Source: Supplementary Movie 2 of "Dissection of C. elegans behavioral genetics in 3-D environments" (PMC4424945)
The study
The authors built a three-view imaging system to track and reconstruct single young adult C. elegans crawling inside gelatin, and compare wild type with mutants in thin films (2-D) and in cubes (3-D).

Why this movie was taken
It shows the animals used to ask what the head contributes to 3-D locomotion. It is a series of clips of wild type, vab-10(e698) (spectraplakin) and eat-4(n2474) (vesicular glutamate transporter) mutants, both chosen because earlier work reported abnormal head movements. The opening clip is labelled "Wild type"; the last usable frame has no label, and the order of the other clips is presumed from the caption. Bright-field, single view, no fluorescent marker; the worm is dark against grey gelatin. For the related experiments worms were in 2% gelatin, probably also here. Recorded at 13 frames/s while the worm was tracked manually, so the background can shift; many file frames are duplicates. No clock or scale bar is seen in the frames provided.

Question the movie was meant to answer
How do the head and body of each strain move while crawling in a 3-D environment, and do the strains differ?

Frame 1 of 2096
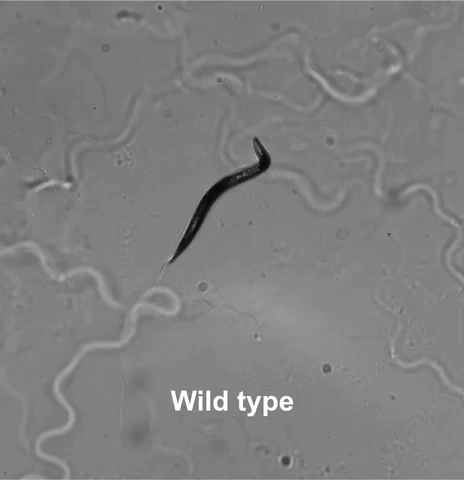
This young adult worm crawls by passing bends along its body, with body-wall muscle contracting on one side while the opposite side relaxes. In *C. elegans* generally, cholinergic motor neurons drive this contraction, GABAergic ones relax the opposing muscle, and stretch feedback helps carry each bend tailward. Along most of the body the wiring restricts bending to the dorsoventral plane, but head and neck muscles are controlled more finely and can also bend sideways, so in 3-D the head could steer the animal out of its plane. The mutants probe two levels of this system: EAT-4 loads glutamate into synaptic vesicles, while the spectraplakin VAB-10 helps the epidermis transmit muscle force to the cuticle.

The wild-type animal is now in a bent crawling posture, with the blunt, paler head end flexed sharply at the neck, a gentler opposite curve at midbody and a nearly straight rear tapering to a fine tail. The neck bend may be a steering movement or the start of a new wave; one frame cannot show which, or the direction of travel. Wavy and looped tracks, some out of focus and so probably at other depths, suggest that worms have pushed through the gel on varied courses, though this animal need not have made them all.

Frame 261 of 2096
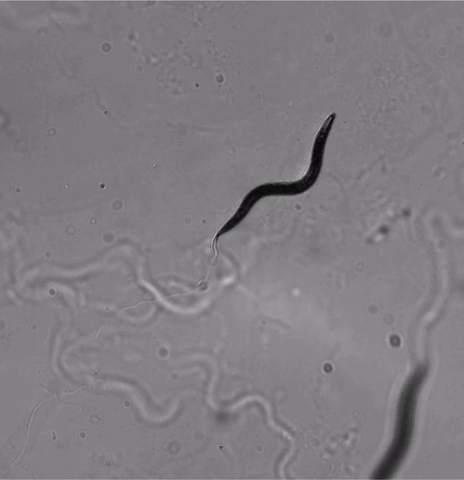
The wild-type animal crawls forward by sending bends from head to tail, which settles the earlier doubt about its direction. The sharp neck bend opens into a broader curve farther back along the body, so at least its in-plane part was probably the start of a wave. The head then points to alternate sides in the sampled views, while the body advances almost two body lengths relative to the gel tracks. Its early stillness is a held title image, not a pause.

In *C. elegans* generally, AVB interneurons promote forward crawling through B-type motor neurons, whose sensitivity to stretch helps each body region copy the bend ahead. The surrounding gel resists sideways slip, turning these waves into thrust. A thin winding trace behind the tail is probably the worm's own fresh, partly closed channel. A second worm, blurred and so at another depth, supports several animals having made the tracks. This single view cannot measure head bending toward or away from the camera.

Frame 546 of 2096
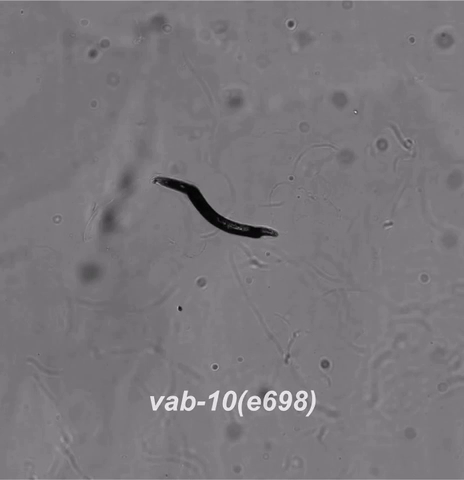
The wild-type worm keeps crawling forward until its clip ends, advancing nearly two more body lengths relative to the gel, with its tail following the head's winding path. Its head drive is not an oscillation of fixed size or timing: the front half was nearly straight, then curled deeply to one side before the nose swung the other way, and matching swings are roughly 36 to 68 file frames apart. Such unequal swings could be steering, though bending in depth would also make the body look straighter in this single view. Just before the last swing the nose turns dark and blunt, then re-emerges as a paler hook to the other side, which suggests a brief tilt in depth.

The scene then dissolves to a *vab-10(e698)* mutant on a held title image, so nothing yet shows how it moves. The end with a fine, clear filament beyond an abrupt kink is probably the tail. The other end narrows suddenly to a pale, blunt tip, probably the head. In *C. elegans* generally, VAB-10A is part of the epidermal structures that connect body-wall muscle to cuticle (PMC2553197). Weakened attachment could deform the body, but a momentary contraction or foreshortening could look similar; a shape that persists during crawling would favour deformity.

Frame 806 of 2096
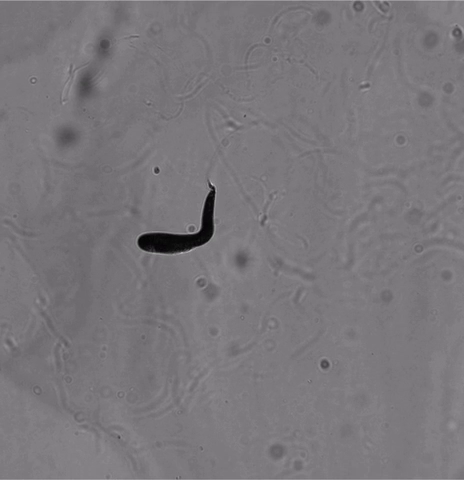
The *vab-10* mutant crawls forward with the abruptly narrowed, pale end leading, while the kinked end thins into a tail that trails a winding channel. The head curls to one side, straightens, then turns again as bends pass tailward. At the last turn the bend stays beside the same bubble while the rear slides toward it, so the gel offers enough grip for the body to follow its own path with little sideways slip.

The kink near the tail disappears, arguing against fixed deformity there. The abrupt narrowing behind the nose also comes and goes, so viewing angle or muscle contraction probably contributes, though mild head deformity remains possible. Now the front looks short, thick and rounded, with no tapered nose. The head has probably bent in depth and is hidden by or overlaps the body, though contraction could add thickness. This allele evidently still permits wave propagation and strong head bending; VAB-10A is essential for embryonic elongation (PMC2553197), so an animal that reached adulthood probably keeps some of its function.

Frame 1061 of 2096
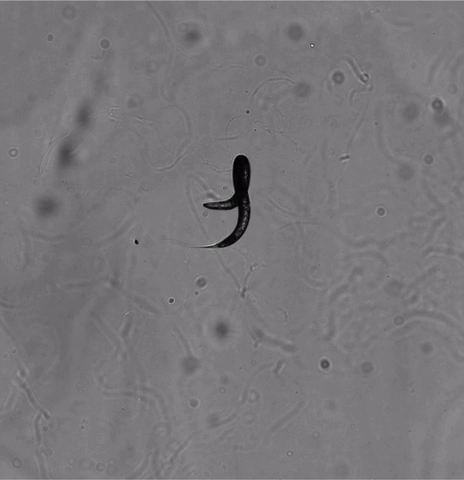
The *vab-10* mutant twice steers into a hairpin by folding its head back across its own body, then crawls forward through the turn. In the first turn, the tapered, paler head emerges across the body, and the tail is later drawn to where the rounded front had been. That front was therefore the fold itself, supporting the earlier reading of a bend in depth. Head and trunk must lie at different depths where they cross, although one view cannot tell which is nearer.

Between turns, regular bends pass tailward. The head then coils again, and the new fold stays fixed relative to the gel while the tail approaches it, so the body is threading its own channel with no reversal evident. On agar, SMD and RIV motor neurons help shape steep turns; here, sustained one-sided neck contraction with a sideways component is probable. This allele therefore leaves out-of-plane head bending possible, but one animal cannot show whether such folding is exaggerated compared with wild type.

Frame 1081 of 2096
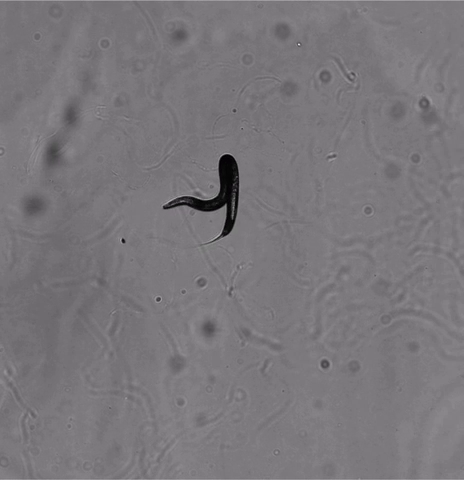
The *vab-10* mutant's head resumes ordinary undulation while its trunk still threads the hairpin. The nose advances about two body widths through the gel and the tail withdraws by a similar distance, while the rounded top of the fold stays put. The fold has therefore passed to more posterior muscle, now near midbody, as the curved rear straightens on entering it. In front, the neck keeps its turn and a second, opposite curve appears just behind the nose, so the head circuit can start a new bend before the last one has cleared the trunk.

The coil also comes uncrossed. The head had curled to one side of the trunk and emerged on the other, but the two arms now lie side by side, with the rear arm shifted sideways by roughly two-thirds of a body width. The trunk has thus not simply followed the head's path: it slipped sideways here, as a tight coil might when its trunk straightens inside a yielding channel. Midbody wiring mainly allows dorsoventral bending, so a fold in depth there suggests that the dorsoventral plane is tilted toward the viewing axis, although the channel walls could also bend the trunk passively.

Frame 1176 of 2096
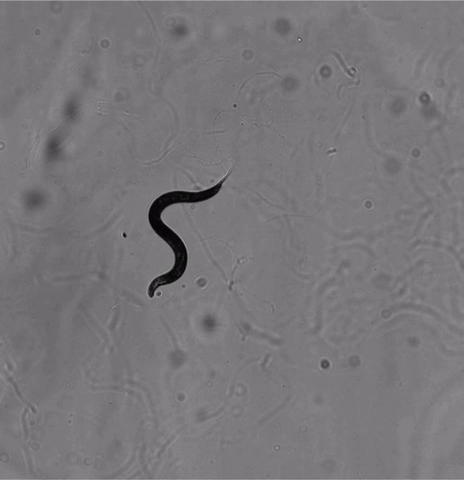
The *vab-10* mutant completes its hairpin by drawing its whole rear through the fold, and its heading in this view is now nearly reversed. The fold holds its place in the gel as ever more posterior body passes it. The rear shortens behind the rounded bend, disappears, and re-emerges as a hooked tail that straightens as it clears. The fine tail tip has little or no muscle, so its hook was probably imposed by the channel wall. That supports passive bending at the fold, at least for the last part of the body.

Ahead, the head swings to alternate sides, and its first bend stays almost fixed beside the same gel features while the body slides through it, leaving a smooth S-shape. These bends lie largely in the image plane, so if they are dorsoventral, the tilted plane I proposed earlier cannot apply to the whole body; a lateral head bend remains plausible as the fold's origin. *vab-10* muscle and epidermis thus still transmit coordinated, low-slip thrust here.

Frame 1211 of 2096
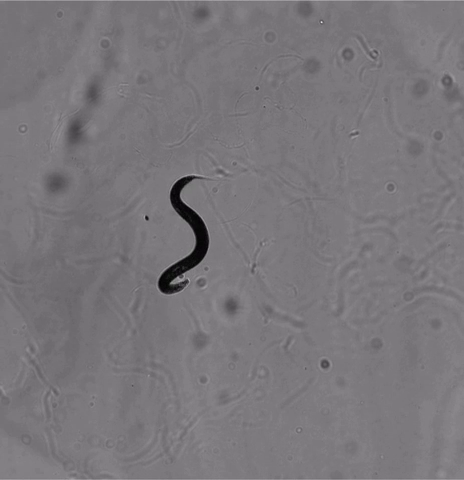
The *vab-10* mutant begins another hairpin by over-deepening an ordinary head swing. Its neck first extends away from the previous nose direction, then the nose hooks back until the head lies beside the neck. This fold curves opposite to the bend behind it, as the next half-wave should, so sustained contraction on the new inner side probably exaggerates the normal alternation. Unlike the earlier fold, both arms are now clearly separate, so the turn lies largely in the image plane. It therefore could be mainly dorsoventral, without the lateral component I proposed for the earlier turns.

Behind it, the two trunk bends stay fixed in the gel while the tail advances about a quarter of a body length, so thrust continues as the head steers. The head curls around a small bubble; contact might have triggered the turn, but their depths are unknown. The nose looks like an abrupt nub mid-swing, yet the head is more evenly tapered once folded, again favouring posture or viewing angle over fixed deformity.

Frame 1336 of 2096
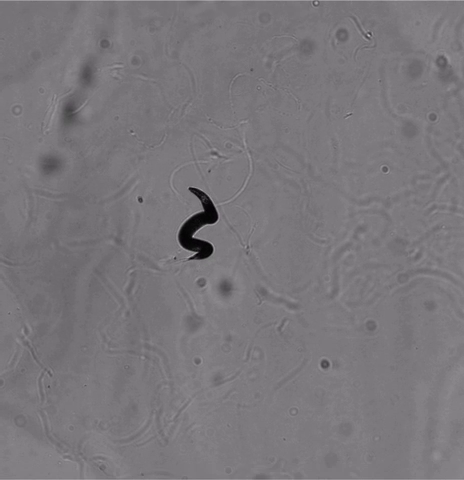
The *vab-10* mutant turns two successive hairpins into a closed loop, then resumes alternating bends and leaves roughly back toward its earlier track. Its nose extends from the first fold, vanishes behind a rounded new one, then emerges pointing at its own tail. Both folds curve the same way in this view, so the head did not simply exaggerate alternate half-waves, as I suggested for the first. A sustained one-sided bias, as in steep turns on agar, is probable, but a bend in depth could hide an intervening swing.

The folds hold their places in the gel while the trunk threads them, and the tail hooks at the first before clearing it, again favouring passive bending there. Ahead, the neck swings one way and then the other, so rhythmic alternation survives the turn. The body now looks short and thick, with tight bends; tilt in depth probably contributes, so these curves cannot yet be called a *vab-10* defect.

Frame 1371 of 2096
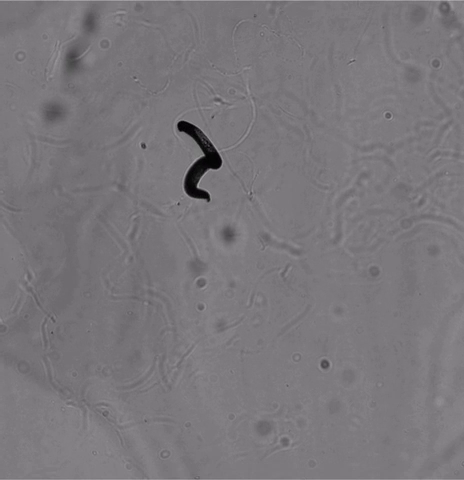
The *vab-10* mutant extends its head while its trunk threads the existing bends, then starts what is probably another fold in depth. The neck bend and the bend behind it hold their places beside the same gel features. The nose straightens out and pushes forward by about one body width, while the tail is drawn into the rearmost bend. There the fine tail tip hooks again, as expected if the channel wall bends it passively.

Next, the tapered, paler head becomes a blunt, dark end that curls slightly to one side and hardly advances. Light crossing overlapping head and neck tissue would explain this, and earlier rounded fronts here proved to be folds, but local contraction is not excluded until the nose re-emerges. The curl turns the same way as the neck bend in this view. A lingering one-sided neck bias is therefore possible, though an opposite swing could be hidden in depth.

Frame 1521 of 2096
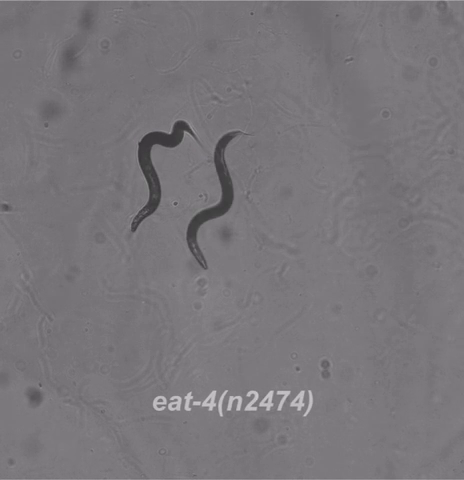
The *vab-10* mutant leaves its folded route by returning to alternating bends. Its nose re-emerges beyond the rounded front, and that bend then holds its place in the gel while the rear threads it, confirming a fold. The next bends curve to opposite sides, so the one-sided neck bias I proposed did not last. The worm's apparent length grows by roughly 40% while its typical width hardly changes. Muscle contraction would thicken the body as it shortens, so the earlier short shape was mostly tilt in depth and overlap at the folds, not deformity.

The head turns away beside a small particle that stays put in the gel as the neck passes, appearing as a bump on the outer bend. Contact could have triggered the turn, but an ordinary half-wave would look similar. In *C. elegans* generally, glutamatergic OLQ and IL1 neurons help shape foraging and head withdrawal to touch, processes that losing EAT-4 could impair.

The two worms now visible belong to overlapping clips; the newly introduced *eat-4* animal has a wavy posture and tapered, paler head, but has not yet shown movement.

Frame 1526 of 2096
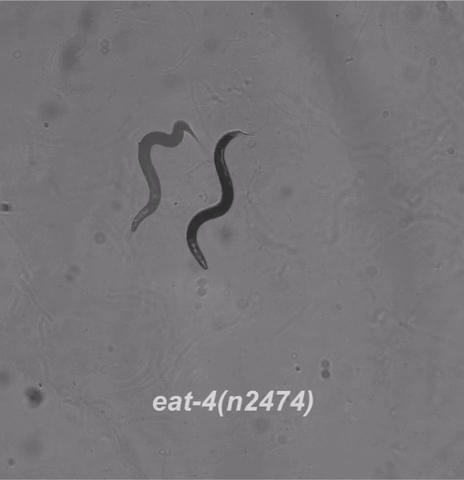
Neither worm changes posture or position, so this interval adds no evidence about locomotion. The *vab-10* animal fades in place as its clip dissolves out, which is not a loss of tissue contrast, and the *eat-4* animal is still a held title image, so its stillness is not a pause in crawling.

The *eat-4* worm's held posture has smooth, opposite bends along the trunk, a paler tapered head and a fine tail. That fits a coordinated body wave without normal EAT-4 function, as expected if cholinergic and GABAergic motor neurons drive the trunk directly. Glutamate in *C. elegans* acts mostly upstream, in sensory neurons and interneurons, so a defect would more likely appear in head swings, turns or reversals, which one posture cannot reveal.

The small bump on the fading *vab-10* worm still sits where the gel particle lay before the worm arrived, so it is the particle at the outer bend and not the vulva.

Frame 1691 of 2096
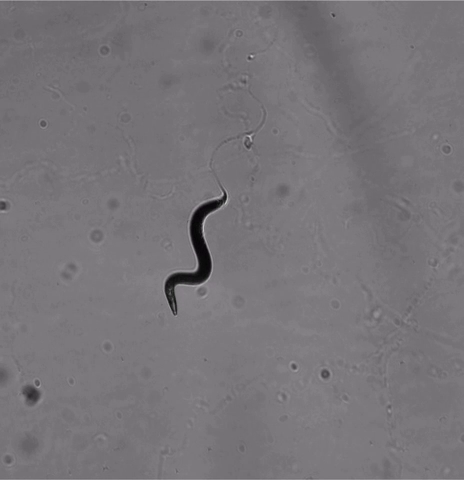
The *eat-4* mutant crawls forward by starting each bend at the head and sending it tailward. The bend that sat just behind the head is now in the rear of the body, yet it has barely moved in the gel, so roughly half a body length has threaded through it with little sideways slip. The fine tail follows the same curves and leaves a winding trace, which stands out partly because the focus changes. Trunk coordination therefore survives in this mutant, consistent with AVB driving B-type motor neurons largely through gap junctions, which do not need glutamate release.

After the title hold, the nose briefly becomes rounded, hooks to one side, extends across and then swings back, leaving a nearly right-angled step. The hook is the opposite half-wave expected next, so it needs no outside trigger. Loss of EAT-4 leaves head alternation possible; whether it alters swing depth or timing needs more cycles and animals.

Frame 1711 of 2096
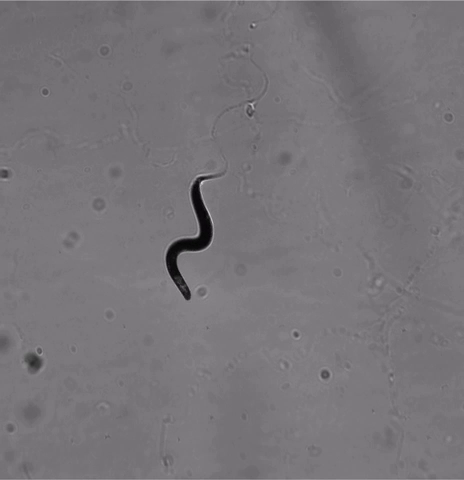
The *eat-4* mutant carries its current half-wave forward, and its nose is probably beginning to bend in depth. The nose advances just over one body width through the gel, turning slightly further to the same side, while the bends behind stay nearly fixed and the trunk threads them. Nearly all of the thicker rear has now passed the hindmost bend, leaving the fine tail lagging across it.

Partway through, the tapered nose becomes rounded and darker, and its visible advance almost stops as the rear continues forward. Tilt or a small fold at the tip would explain both; local contraction or defocus is possible, and re-emergence would help decide. A similar rounding came just before the previous hook, so it may belong to the head rhythm. If it is tilt, head and neck muscles can still bend out of plane without EAT-4, although an ordinary wave on a tilted body could look the same.

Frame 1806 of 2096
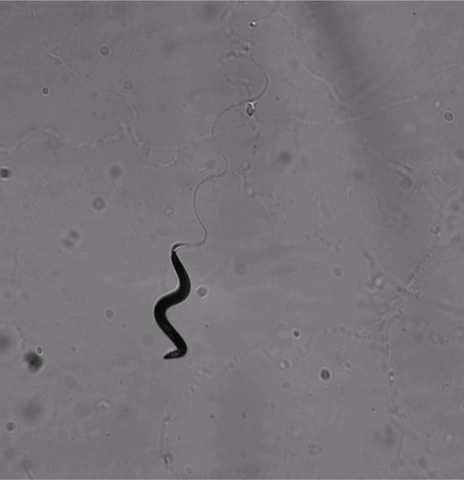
The *eat-4* mutant completes slightly more than one full cycle of head bending, so rhythmic alternation can continue without normal EAT-4. The nose hooks to one side, curls round, extends obliquely the other way, then hooks again to the first side. Between matching phases the head advances a little over a quarter of a body length in a straight line. The bend just behind the head has become the tail's bend while barely moving in the gel, and the fresh trace follows the body's former midline, again indicating little slip.

The rounded, dark nose proves transient: a tapered tip re-emerges as the first hook, and the tip turns blunt again just before the second. Brief tilt in depth at this swing reversal is therefore probable. The hooks are sharper than the return turns, leaving a staircase path with a steady overall heading, so the asymmetry may reflect an oblique bending plane rather than steering. No reversal is seen, but this stretch is too short to attribute that to reduced glutamate drive onto AVA reversal neurons.

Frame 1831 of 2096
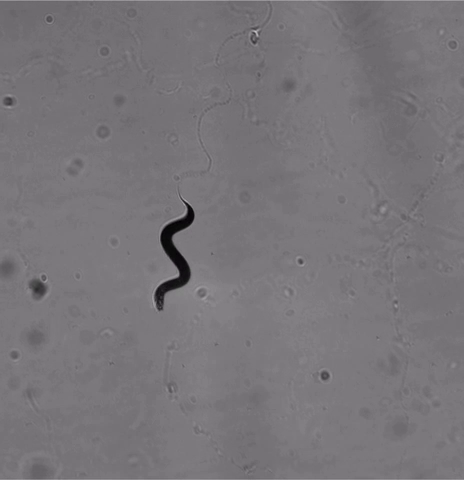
The *eat-4* mutant finishes its sideways head swing and begins the opposite half-wave, so head alternation continues into another cycle without normal EAT-4. The nose first extends about half a body width to one side and nearly stalls, then curls forward by about one and a half body widths. Meanwhile the bends behind stay almost fixed in the gel and the trunk slides through them. The stall is confined to the head: the rear keeps moving, and the fine tail rounds the last corner before straightening, probably guided passively by the channel it leaves as a step-shaped trace.

The head stays pale and mottled through this turn, without the dark rounding seen before the hooks, so marked foreshortening is not evident in this phase. An oblique bending plane alone would project both half-waves symmetrically; my earlier explanation for the staircase therefore also needs a path sloping in depth, or truly unequal bends from the head circuit.

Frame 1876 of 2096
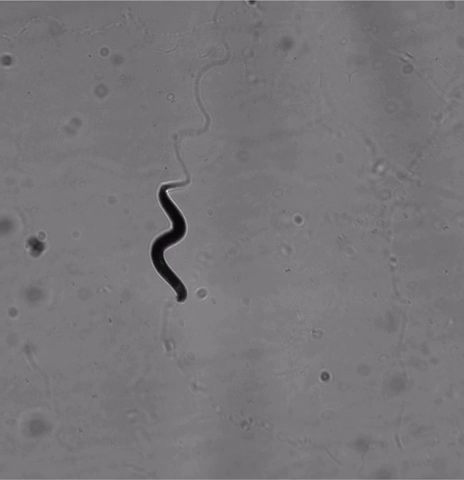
The *eat-4* mutant carries its head through the long, oblique half-wave and is probably starting the opposite one, so its rhythm keeps repeating without normal EAT-4. The nose extends about two and a half body widths through the gel in a smooth curve, then its tip turns slightly back toward the other side. The bends behind it stay nearly fixed relative to gel particles while the rear threads them, and only the narrow tail is left crossing the hindmost corner.

The pale, tapered head becomes rounded and then a dark, blunt nub, the same sequence seen before the earlier hooks. Recurrence at this phase makes a chance head movement less likely, although a focus change adds some uncertainty. Ordinary dorsoventral waves on an obliquely tilted, sloping path could foreshorten the nose once per cycle, so my earlier inference of out-of-plane bending by head and neck muscles is not required. A second view would be needed to separate these possibilities.

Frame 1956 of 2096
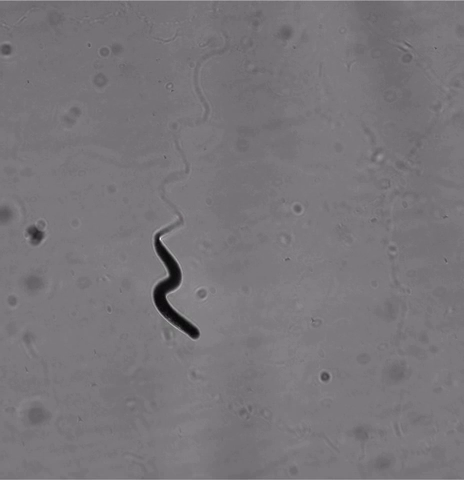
The *eat-4* mutant completes another full head cycle, confirming that the dark nub marked the start of the opposite half-wave. The nose turns sharply sideways, its tapered, pale tip then curls forward, and the head extends obliquely back toward the first side before becoming dark and rounded again, about 80 file frames after the last time. This fourth recurrence ties the blunting to one phase of a steady rhythm, making a regular tilt in depth more likely than a chance movement or local contraction.

The bends stay almost fixed in the gel as the trunk threads them. The former midbody bend is now a corner crossed by the fine tail, so wave propagation and low-slip thrust continue without normal EAT-4.

The latest swing runs more sideways than the last, carrying the nose about one body width beyond the preceding bend on that side. The heading may therefore be changing, so the steady heading I described earlier may not hold. A deeper head bend or a shift in the path's tilt could explain this; the next half-wave should help show whether it is a turn.

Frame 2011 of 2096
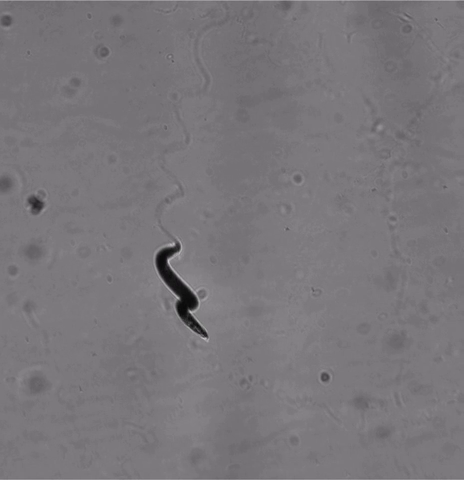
The *eat-4* mutant makes the expected opposite half-wave and then swings back toward the first side, so its head rhythm completes another cycle. The dark front stays put in the gel as a bend while the head emerges beside it, first as a nub and then as a pale, tapered nose. That front was therefore a neck bent or tilted in depth, not a contracted tip. The head now partly overlaps the neck, probably at a different depth, so much of this short half-wave may run along the viewing axis and be hidden.

The new corners on both sides lie one to two body widths farther toward the side of the last swing. This answers the earlier question: the worm has veered modestly rather than made a hairpin. A slight head-bending bias could steer it, but a change in the path's tilt remains possible.

Behind, the trunk threads the fixed bends and the tail reaches the next corner. Even this tight fold can thus be followed without normal EAT-4 and without visible reversal.

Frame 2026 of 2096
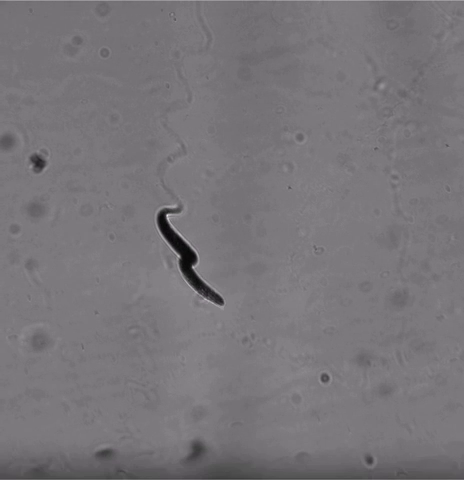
The *eat-4* mutant extends its current half-wave and keeps veering toward the same side, so the change in heading now spans more than one swing. The nose advances about one body width through the gel in a smooth arc and already lies about two body widths beyond the last corner on that side. A sustained small bias in head-muscle drive could produce this. A changing tilt is also likely to contribute, because the body now looks roughly a fifth shorter than when the clip began, although part of it is hidden at the neck fold.

The neck fold and the bend behind it hold their places in the gel as the trunk threads them. Nearly all the thick rear has now left the hindmost corner, leaving only the narrow tail crossing it, so the tight fold has not stalled propulsion.

The tapered, mottled nose becomes darker and blunter as the swing lengthens. If it follows the earlier cycles, the tip is starting to tilt in depth ahead of the opposite half-wave, but that turn is not yet visible.

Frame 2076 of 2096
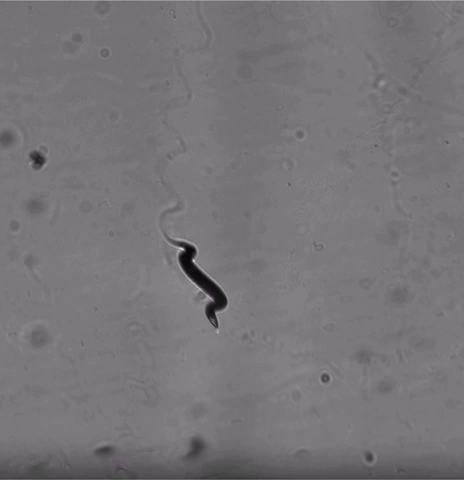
The *eat-4* mutant makes the opposite half-wave predicted by its blunt nose. The dark front holds its place as a new neck bend while the head emerges beside it, first as a nub and then as a pale, tapered nose curling back toward the overall heading. The blunting thus again marks the switch between half-waves, when the head or neck probably tilts in depth; an oblique dorsoventral wave or a true sideways bend could do this.

The trunk threads its fixed bends, and the fine tail rounds the old corner to approach the former neck fold, so propulsion stays low-slip. The newest corners on both sides lie a little over two body widths beyond their predecessors, extending the gradual veer. The unchanged posture at the end is probably a held image. Normal EAT-4 is evidently not essential for rhythm or gradual course change here, but these single animals cannot establish strain differences.

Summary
*C. elegans* crawls through gel by alternating muscle contraction at the head and passing each bend tailward. In general, cholinergic motor neurons drive one side, GABAergic ones relax the other, and stretch feedback helps propagate the wave. Here gel resistance turned the waves into thrust: wild-type and *eat-4* trunks followed the head's path to within about 0.3 body width on average.

Times are file frames, because duplicates and title holds prevent reliable conversion to seconds. The wild-type worm (moving about 77–464) crawled over three body lengths with alternating, unequal head swings. The *vab-10* worm (moving from about 585 to 1508) alternated wave crawling with repeated steep turns: hairpins by 1061, completion of one by 1176, another at 1211, a loop by 1336 and a fold in depth resolved by 1521. The *eat-4* worm (moving from about 1625 to 2076) repeated regular head cycles along a staircase path, then veered gradually after about 1940. I identified no sustained reversal.

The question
The movie answers partly: it shows how each animal moves, but not whether the strains differ. All three alternate head bends, pass them tailward and advance. The *eat-4* head cycle is steady, 72–80 file frames, and carries the worm about a third of a body length in this view; wild-type cycles vary from about 36 to 88 frames and carry it about half. The *eat-4* path tilts in depth, so its advance is underestimated. The *vab-10* animal makes hairpins and folds (1061, 1211, 1336) that the wild-type clip lacks; 16 sampled views of the paper's wild-type reconstruction also show none. These contrasts could reflect genotype, individual variation, viewing angle or clip choice. With apparently one animal per strain, abnormal head movement cannot be established.

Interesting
First, the *vab-10* worm made successive hairpins, two curving the same way in this view (1211–1336). On flat surfaces wild-type deep turns bend ventrally (PMC5030097), so a normal turning bias could do this, as could altered muscle–cuticle mechanics. The turns are clear; their link to VAB-10 is weak. Three-view turn counts in many worms with the ventral side marked, epidermal *vab-10* rescue and SMD/RIV silencing could test this.

Second, the *eat-4* nose darkened and blunted at the same phase of six successive cycles (near 1633, 1713, 1791, 1877, 1957, 2037), suggesting a rhythmic tilt in depth. The wild-type nose did the same before its last swing (about 453), so this is not special to *eat-4*. Its cause could be an oblique dorsoventral wave or lateral head bending. Three-view reconstruction with a marked ventral side, plus head-muscle calcium imaging, would distinguish them.

Third, the *vab-10* tail tip, with little or no muscle, hooked at folds and straightened on clearing them (1176, 1336), so passive channel guidance is probable. Yet one coil came uncrossed as its rear arm slipped sideways by roughly two-thirds of a body width (1061–1081), so the channel does not always hold the trunk. Optogenetically silencing posterior muscle during a turn, in gels of different stiffness, would show how far the rear is guided passively.

